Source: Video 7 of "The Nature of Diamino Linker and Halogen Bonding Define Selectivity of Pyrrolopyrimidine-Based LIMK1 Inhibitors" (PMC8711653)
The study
The authors synthesise pyrrolopyrimidine compounds designed to inhibit the LIM-domain kinases LIMK1 and LIMK2, which phosphorylate the actin regulator cofilin. They test the compounds in kinase assays, by docking and in a cell migration assay.

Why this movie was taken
It is one of the live recordings of the scratch assay. A confluent layer of C6 cells (a rat glioma line) in a 24-well plate was scratched through the middle of the well, washed with PBS, treated and moved straight to a stage-top incubator at 37°C and 5% CO2. The assay covered untreated cells and cells given lead compound 1 or compounds 22 to 26. The file has no descriptive caption and the two frames seen have no label, so which condition this is remains unknown. Single panel, phase contrast, x10 objective, no fluorescent marker. The methods state one image every 10 min for 24 h; no clock or scale bar is visible in the two frames seen.

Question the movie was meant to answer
How do the cells on either side of the scratch behave over time under this condition, and how fast do they move?

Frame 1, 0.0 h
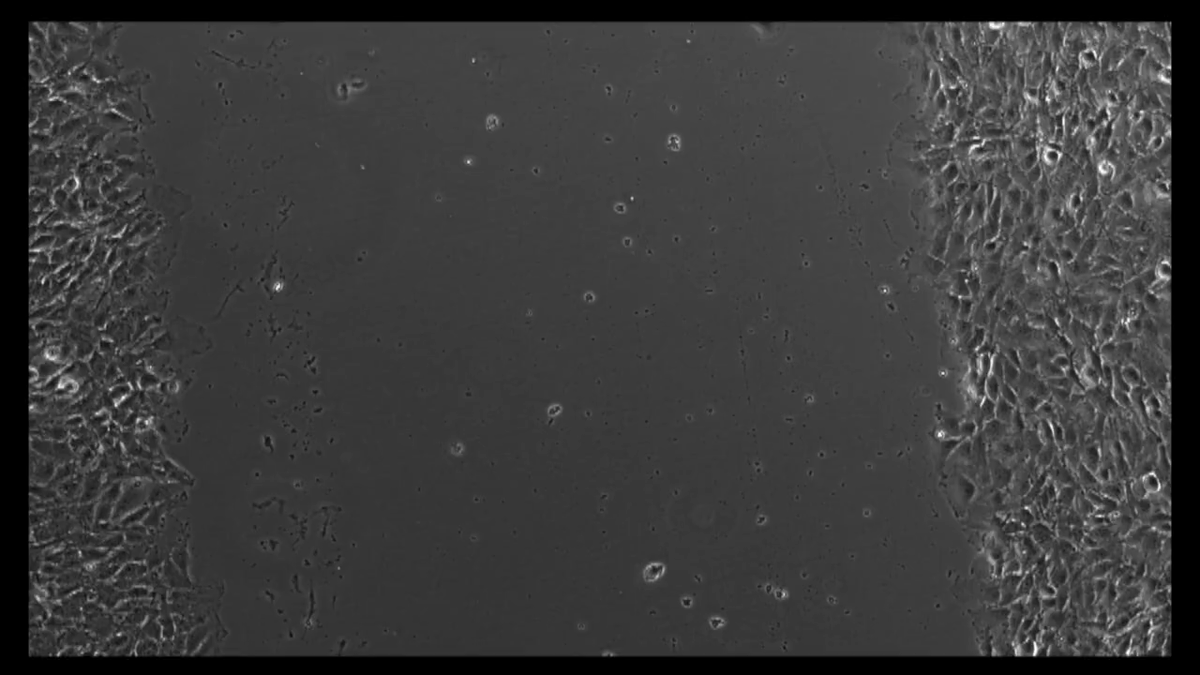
Two confluent sheets of C6 glioma cells face each other across a strip cleared by the scratch, and the cells at each margin have just lost their neighbours on one side. In migrating cells generally, Rac and Arp2/3 drive branched actin growth that pushes a flat lamellipodium into free space, while adhesions and myosin pull the body after it. Cofilin severs old filaments and recycles actin for this cycle; LIMK1 and LIMK2 switch cofilin off by phosphorylating it. Blocking LIMK should therefore disturb actin turnover and, probably, migration, although whether these cells received an inhibitor is unknown.

At this point the gap is open across about two thirds of the field, with no spread cells bridging it. Behind the margins the cells are tightly packed, mostly spindle-shaped or polygonal, with a few rounded, phase-bright cells that could be dividing or dying. Along one margin, some cells already extend broad, thin, phase-dim lamellae onto the bare plastic, so protrusion has probably begun, though cells stretched by the cut could look similar. Fragments in the gap, some in a band parallel to that margin, are probably remnants of scraped cells; the scattered round bodies are probably detached cells or debris.

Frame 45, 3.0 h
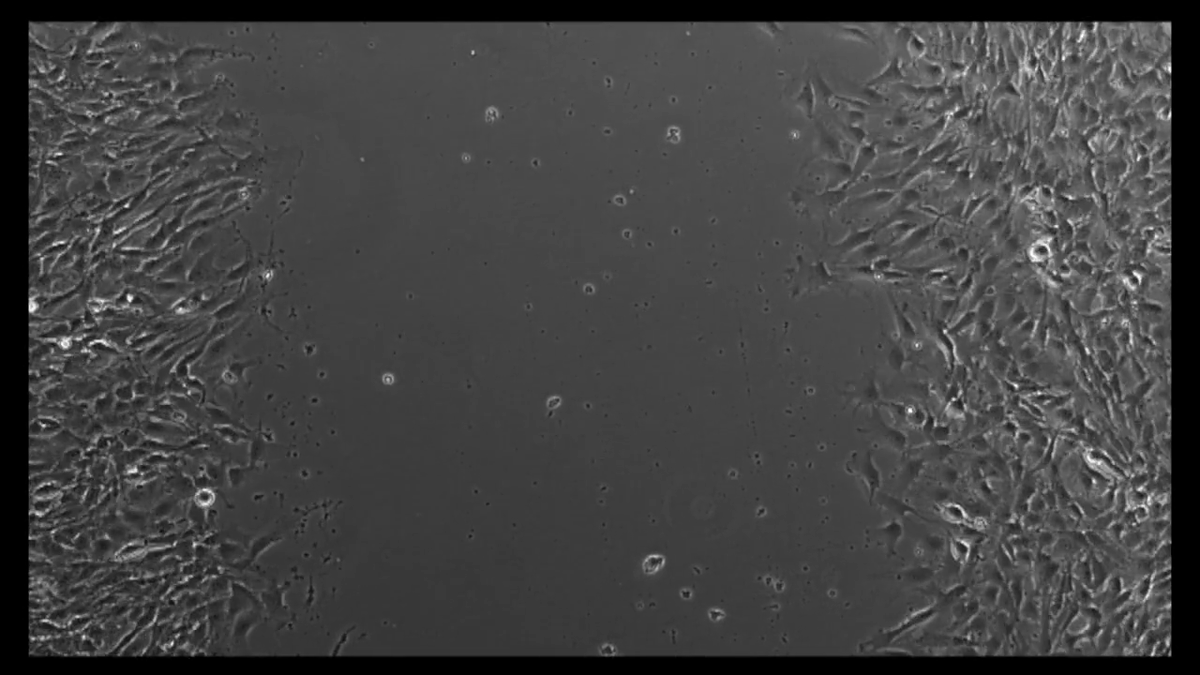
Both C6 sheets are now migrating into the gap, which has narrowed from about two thirds of the field to roughly half. The margins creep in the first half hour, then advance steadily, so the gap loses about 5% of the field width per hour, shared almost equally between the two fronts. Actin assembly, adhesion and contraction are therefore working well enough to move whole cells. That does not tell us whether LIMK was inhibited.

Front cells have lengthened and turned to point into the gap, and cells several rows back have spread apart. Migration and spreading therefore probably drive most of the advance; 3 h is too short for division alone to supply it. The advance is ragged: on one side a tongue of cells leads while neighbours below lag, and some front cells barely touch those behind, suggesting loose cell–cell adhesion. The opposite front has passed its early lamellae, supporting real protrusion there, and reached the scraped remnants. Rounded cells, some paired, come and go behind both fronts; some are probably dividing.

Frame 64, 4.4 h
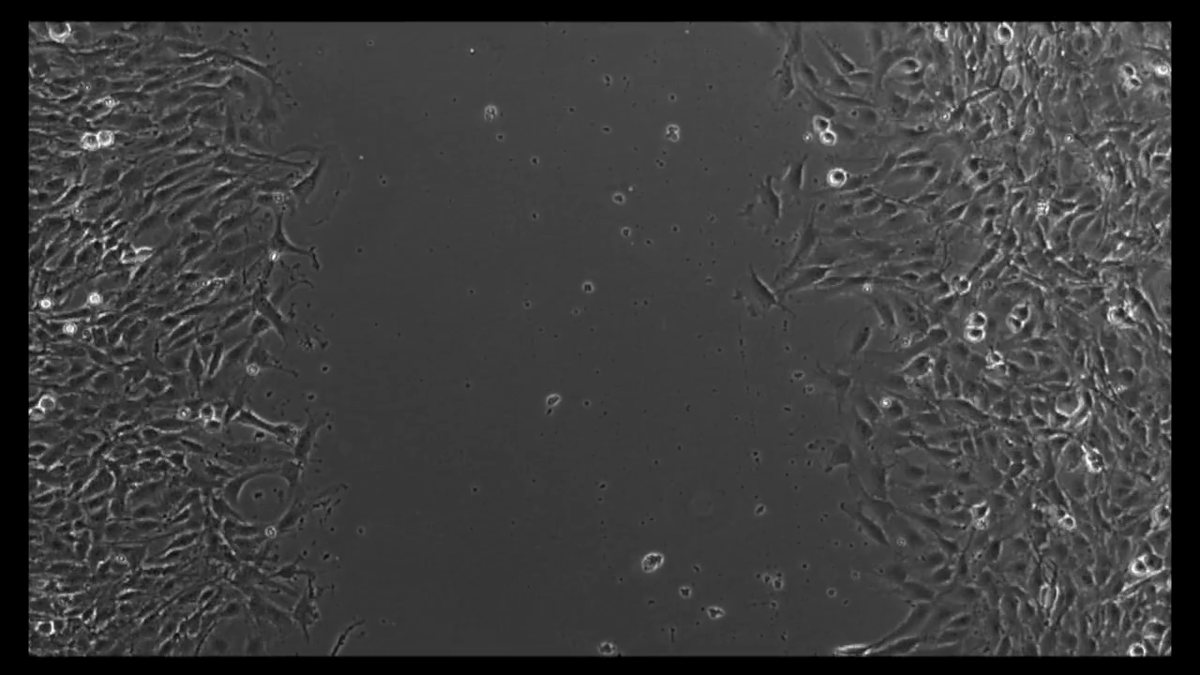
Both C6 sheets keep migrating at roughly the pace of the first three hours, and the gap shrinks from about half of the field to a little over two fifths. Adhesion between front cells is evidently weak. Several cells at the tip of the leading tongue have pulled clear of those behind and now crawl as separate spindles, while neighbours below still lag. The opposite front has moved into the scraped remnants, where one leader has spread a broad, thin lamella, probably built by branched actin. Farther along that front, cells arch around a small bare patch.

Division is now clear. Behind the tongue, two cells are round and phase-bright at 4.1 h and paired by 4.4 h, and another pair forms close to the front. An earlier rounded cell split and flattened back within about 40 min. Actin and myosin therefore still support mitotic rounding and cytokinesis. These scattered divisions add cells, but migration still probably drives most of the advance. None of this reveals whether LIMK was inhibited.

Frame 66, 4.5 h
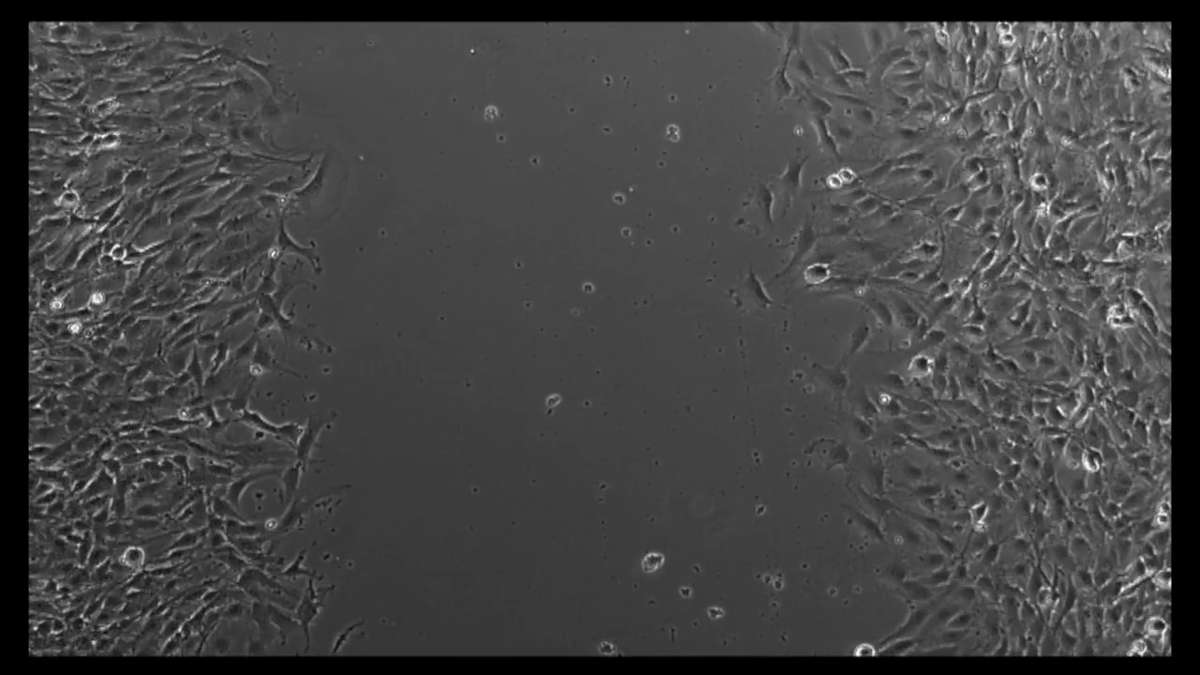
C6 cells near both fronts are still passing through mitosis while the gap barely narrows. At the edge of the leading sheet, the single rounded, phase-bright cell has become two touching daughters in almost the same place, so it is completing cytokinesis. The pair just beside it is no longer round, and spindle-shaped cells lie there now, probably its daughters readhering. Pairs deeper in both sheets have also flattened, while other cells have newly rounded, including one in the leading tongue. These are probably entering mitosis, although rounding alone cannot exclude death.

The detached leaders creep only slightly farther, and on the opposite front one cell keeps a broad, thin lamella facing the gap. All of this happens within a single 10-min step between recorded images, so cells split, or begin to respread after splitting, within about 10 min. Cortical actomyosin and adhesion turnover evidently still support rounding, division and respreading, but the treatment remains unidentifiable.

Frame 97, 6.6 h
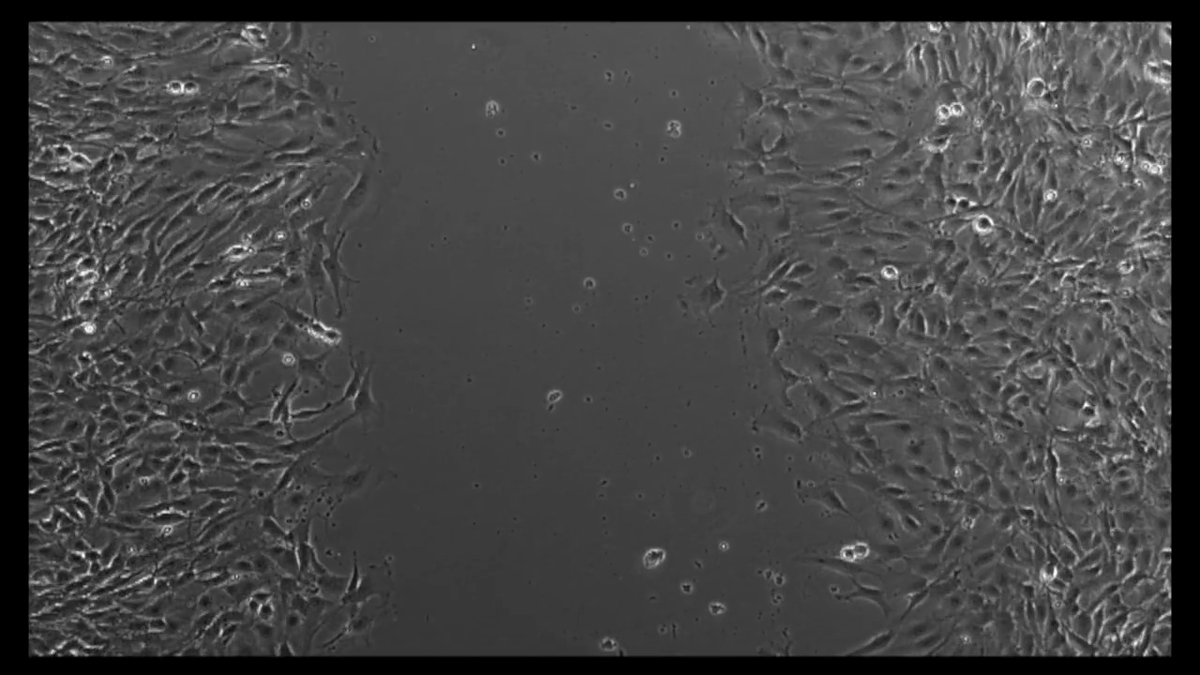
Both C6 sheets keep migrating, and the gap narrows from a little over two fifths of the field to somewhat more than a third. On the side with the detached leaders, cells behind are catching up and the lagging stretch below fills in, so the front is becoming less ragged. The leaders still crawl ahead singly, again consistent with weak cell–cell adhesion.

The rounded cell in the leading tongue was mitotic: it becomes a pair by 4.8 h and has flattened by about 5.2 h. On the opposite margin, two neighbouring front cells become pairs by 5.5 h and respread by about 5.9 h. Division therefore interrupts crawling only briefly. In the leaders' sheet, by contrast, a spread cell rounds up in place by about 5.8–6.0 h and has not divided by 6.6 h.

On the opposite margin, elongated front cells arch across a bare bay until about 6.2 h. One of the arching cells then draws in to a smooth, phase-bright oval at 6.3 h and is a pair by 6.5 h, so the arch opens because one of its cells rounds for mitosis and gives up its adhesions. LIMK status remains unknown.

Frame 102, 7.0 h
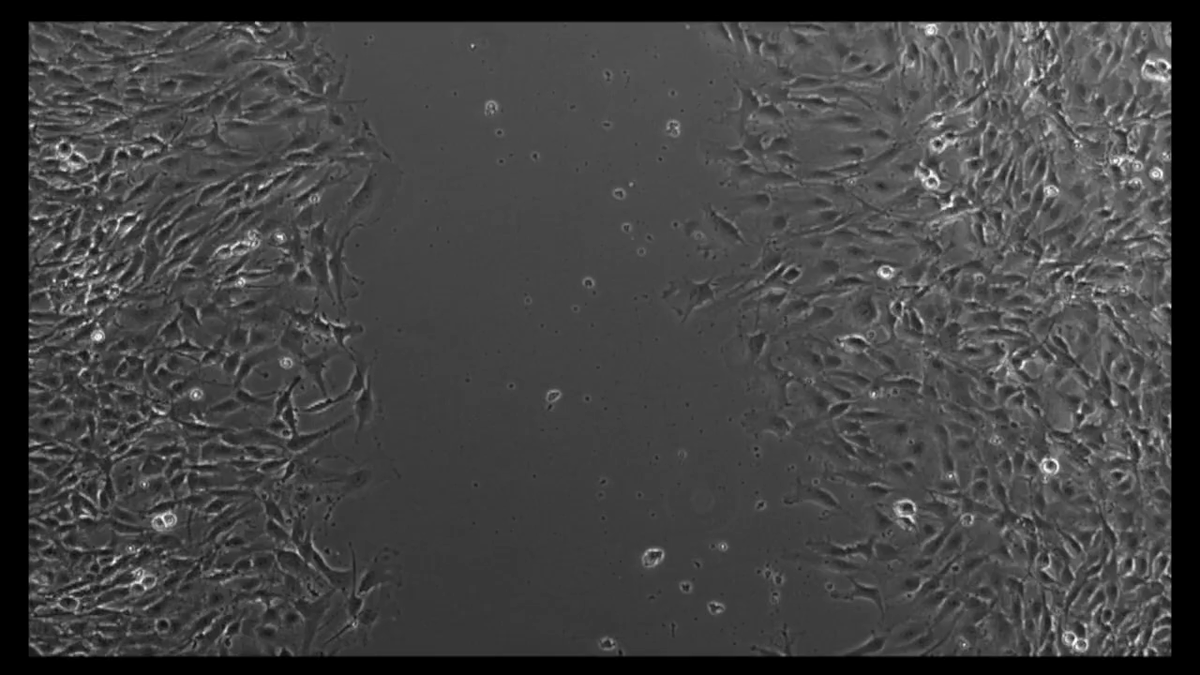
Both C6 fronts keep their pace over these 20 min, and the gap is now about a third of the field. The leaders on the scraped-remnant-free side creep ahead singly, while front cells opposite extend thin processes onto bare plastic.

The new pair at the opened arch loses its bright edges by 6.8 h, and by 7.0 h flat, elongated cells lie there with a process toward the gap. These are probably the daughters, which seem to rebuild adhesions and protrusions within about half an hour of cytokinesis and point again toward free space.

Division continues in both sheets. Behind the arch, two cells are round at 6.8 h and paired by 7.0 h; the pair near the opposite margin has flattened by 6.8 h, leaving low, elongated cells, probably its daughters. One image is recorded every 10 min, so these timings are good only to that step. Mitotic shape changes and readhesion still work; LIMK status remains unknown.

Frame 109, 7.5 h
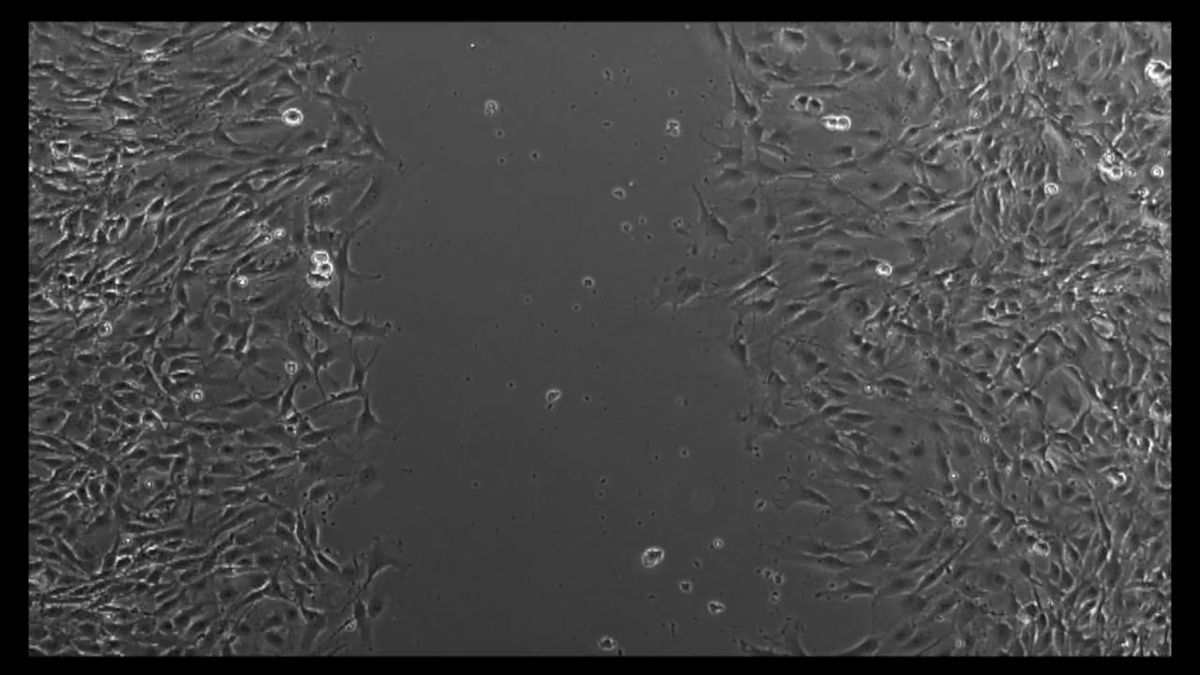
Division is prominent in this interval while the C6 fronts keep advancing, and the gap narrows slightly, to about a third of the field. Just behind the front with the detached leaders, two neighbouring cells round up by 7.3 h. By 7.5 h one is a bright pair, and the other has become two dimmer bodies that are probably daughters already respreading. Deeper in that sheet, a cell rounding at 7.2 h is paired by 7.3 h and flattening by 7.5 h, so the actomyosin cortex and cytokinetic ring still work quickly. One single round cell nearby, round since about 5.8–6.0 h, stays unchanged throughout; it may be held in mitosis, dead or loosely attached.

At the opposite margin, a cell turns phase-bright by 7.3 h and a stack of several round bodies lies there by 7.5 h, probably adjacent divisions, though fragmentation of a dying cell is possible. The most advanced leader has flattened and broadened without moving far, so its protrusion is probably not yet translating into body movement. LIMK status remains unknown.

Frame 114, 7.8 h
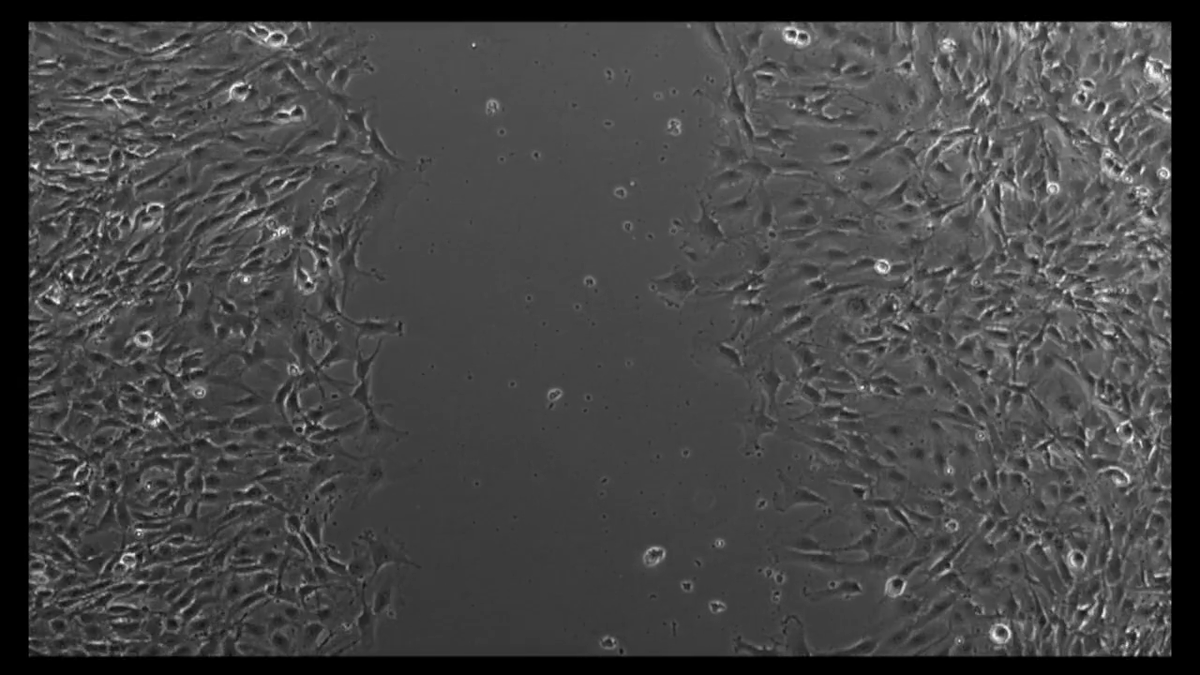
C6 cells finish several divisions while both fronts creep on at close to their usual pace, leaving the gap at about a third of the field after 20 min. The stack of round bodies at the margin opposite the detached leaders loosens by 7.7 h and has largely flattened by 7.8 h, favouring neighbouring divisions over fragmentation of a dying cell. Deeper in that sheet, a round cell is paired by 7.7 h and already flattening. Across the gap, both earlier pairs lose their bright edges and spread, supporting their reading as daughters, while another cell rounds and then pairs. Several cells lower in that sheet have newly rounded, probably entering mitosis. The persistent single round cell still neither divides nor spreads after two hours, making ordinary mitosis less likely.

The most advanced leader pushes a broad lamella forward by 7.7 h, then becomes a more compact fan with a thin rear by 7.8 h. Actin-driven protrusion followed by partial retraction probably explains its small net gain. LIMK status remains unknown.

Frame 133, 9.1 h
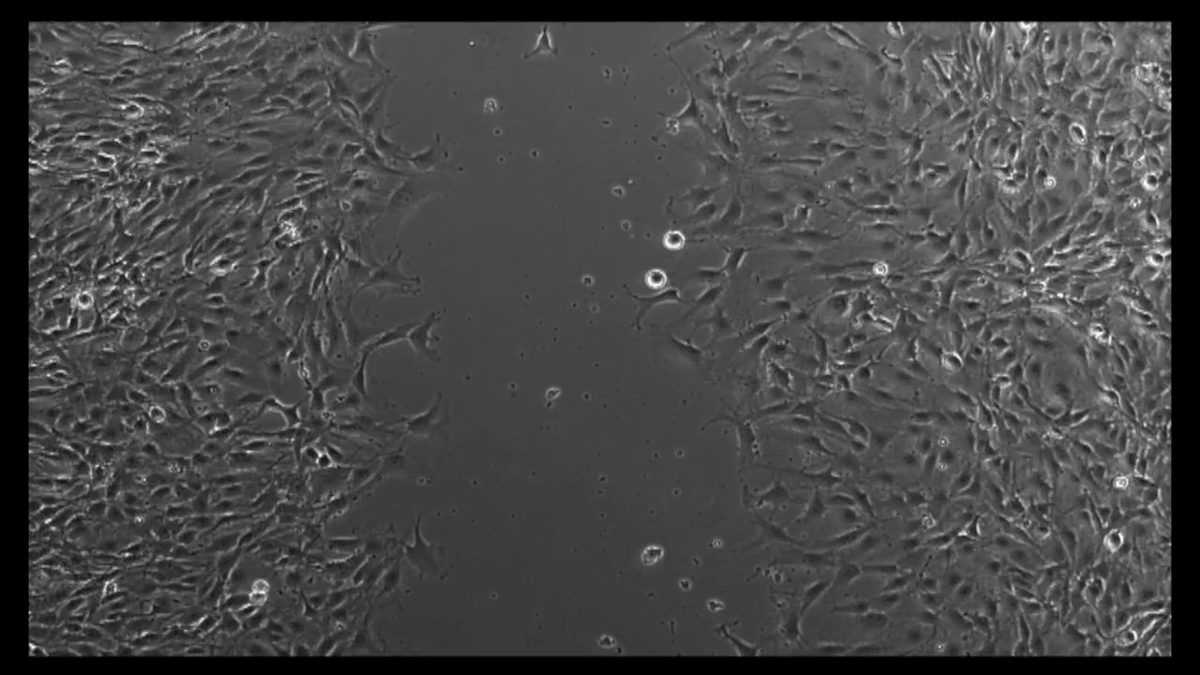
Both C6 sheets keep advancing, and the gap loses about 4% of the field width per hour, narrowing from about a third of the field to little more than a quarter. Lagging parts of the front with the detached leaders fill in, while opposite front cells stretch thin processes and curved arches around small bare bays, probably where myosin tension pulls between separated adhesions. From 8.7 h a cell reaches into the open gap from outside the field; by 9.1 h it is three-pointed, but its rear lies at the field edge, so whether it is alone cannot yet be judged.

The most advanced leader hardly gains ground, becomes compact by 8.7–8.9 h, and by 9.1 h a bright round cell occupies its place, with a second beside it. Both are probably front cells retracting for mitosis, though neither has divided, and detachment or death remains possible. The cells that had newly rounded low in that sheet are paired by 8.0 h and flattened by 8.2 h, confirming mitosis; a cell on the opposite margin pairs by 8.2 h and respreads by 8.4 h. LIMK status remains unknown.

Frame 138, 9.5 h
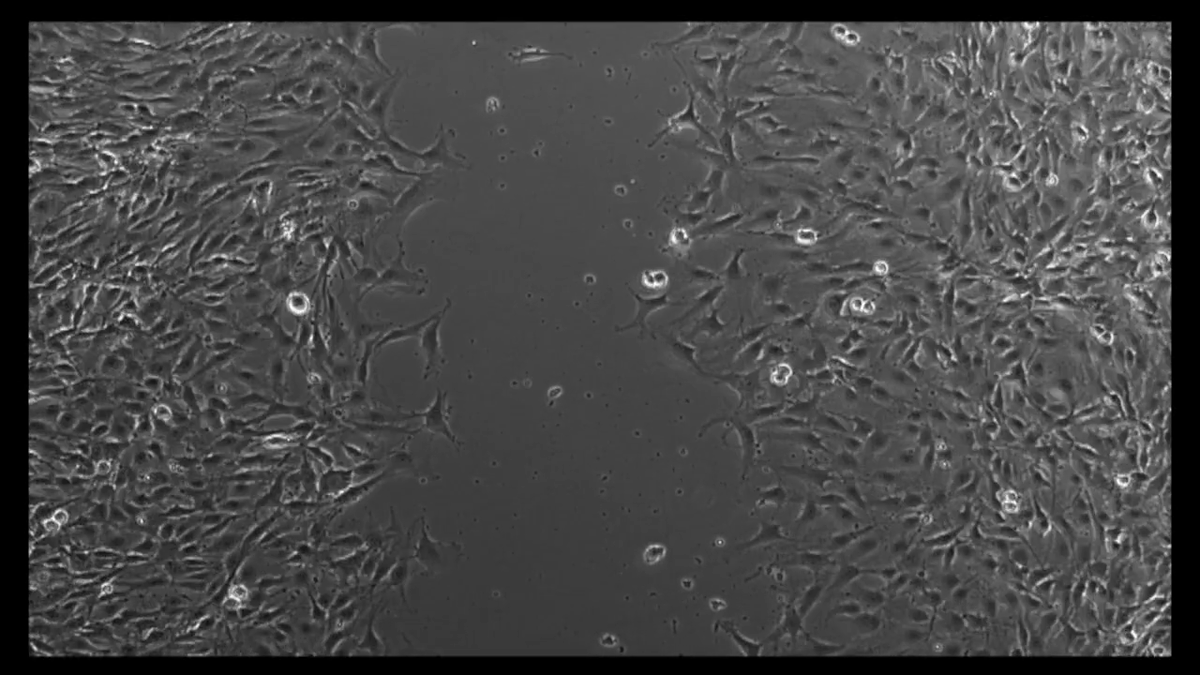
Division again marks this short interval, while both C6 fronts keep moving and the gap narrows slightly, to about a quarter of the field. The two bright round cells at the front with the detached leaders were mitotic, not dying: the upper one is paired by 9.3 h and already losing its bright edges by 9.5 h, when the lower one has paired too. Several cells deeper in that sheet go from round to paired. Just behind the opposite front, a cell draws in its ragged edges at 9.3–9.4 h and is a bright sphere by 9.5 h, probably as adhesions disassemble and cortical actomyosin tightens for mitosis.

The cell that entered the gap comes fully into view and touches no neighbour, so these cells can migrate alone. It changes from three-pointed to compact, then to a spindle lying across the gap, shifting only slightly; it has probably repolarised without a neighbour's guidance. In the sheet opposite the detached leaders, a small bare hole beneath an arched cell narrows almost to a slit as neighbours spread over it. LIMK status remains unknown.

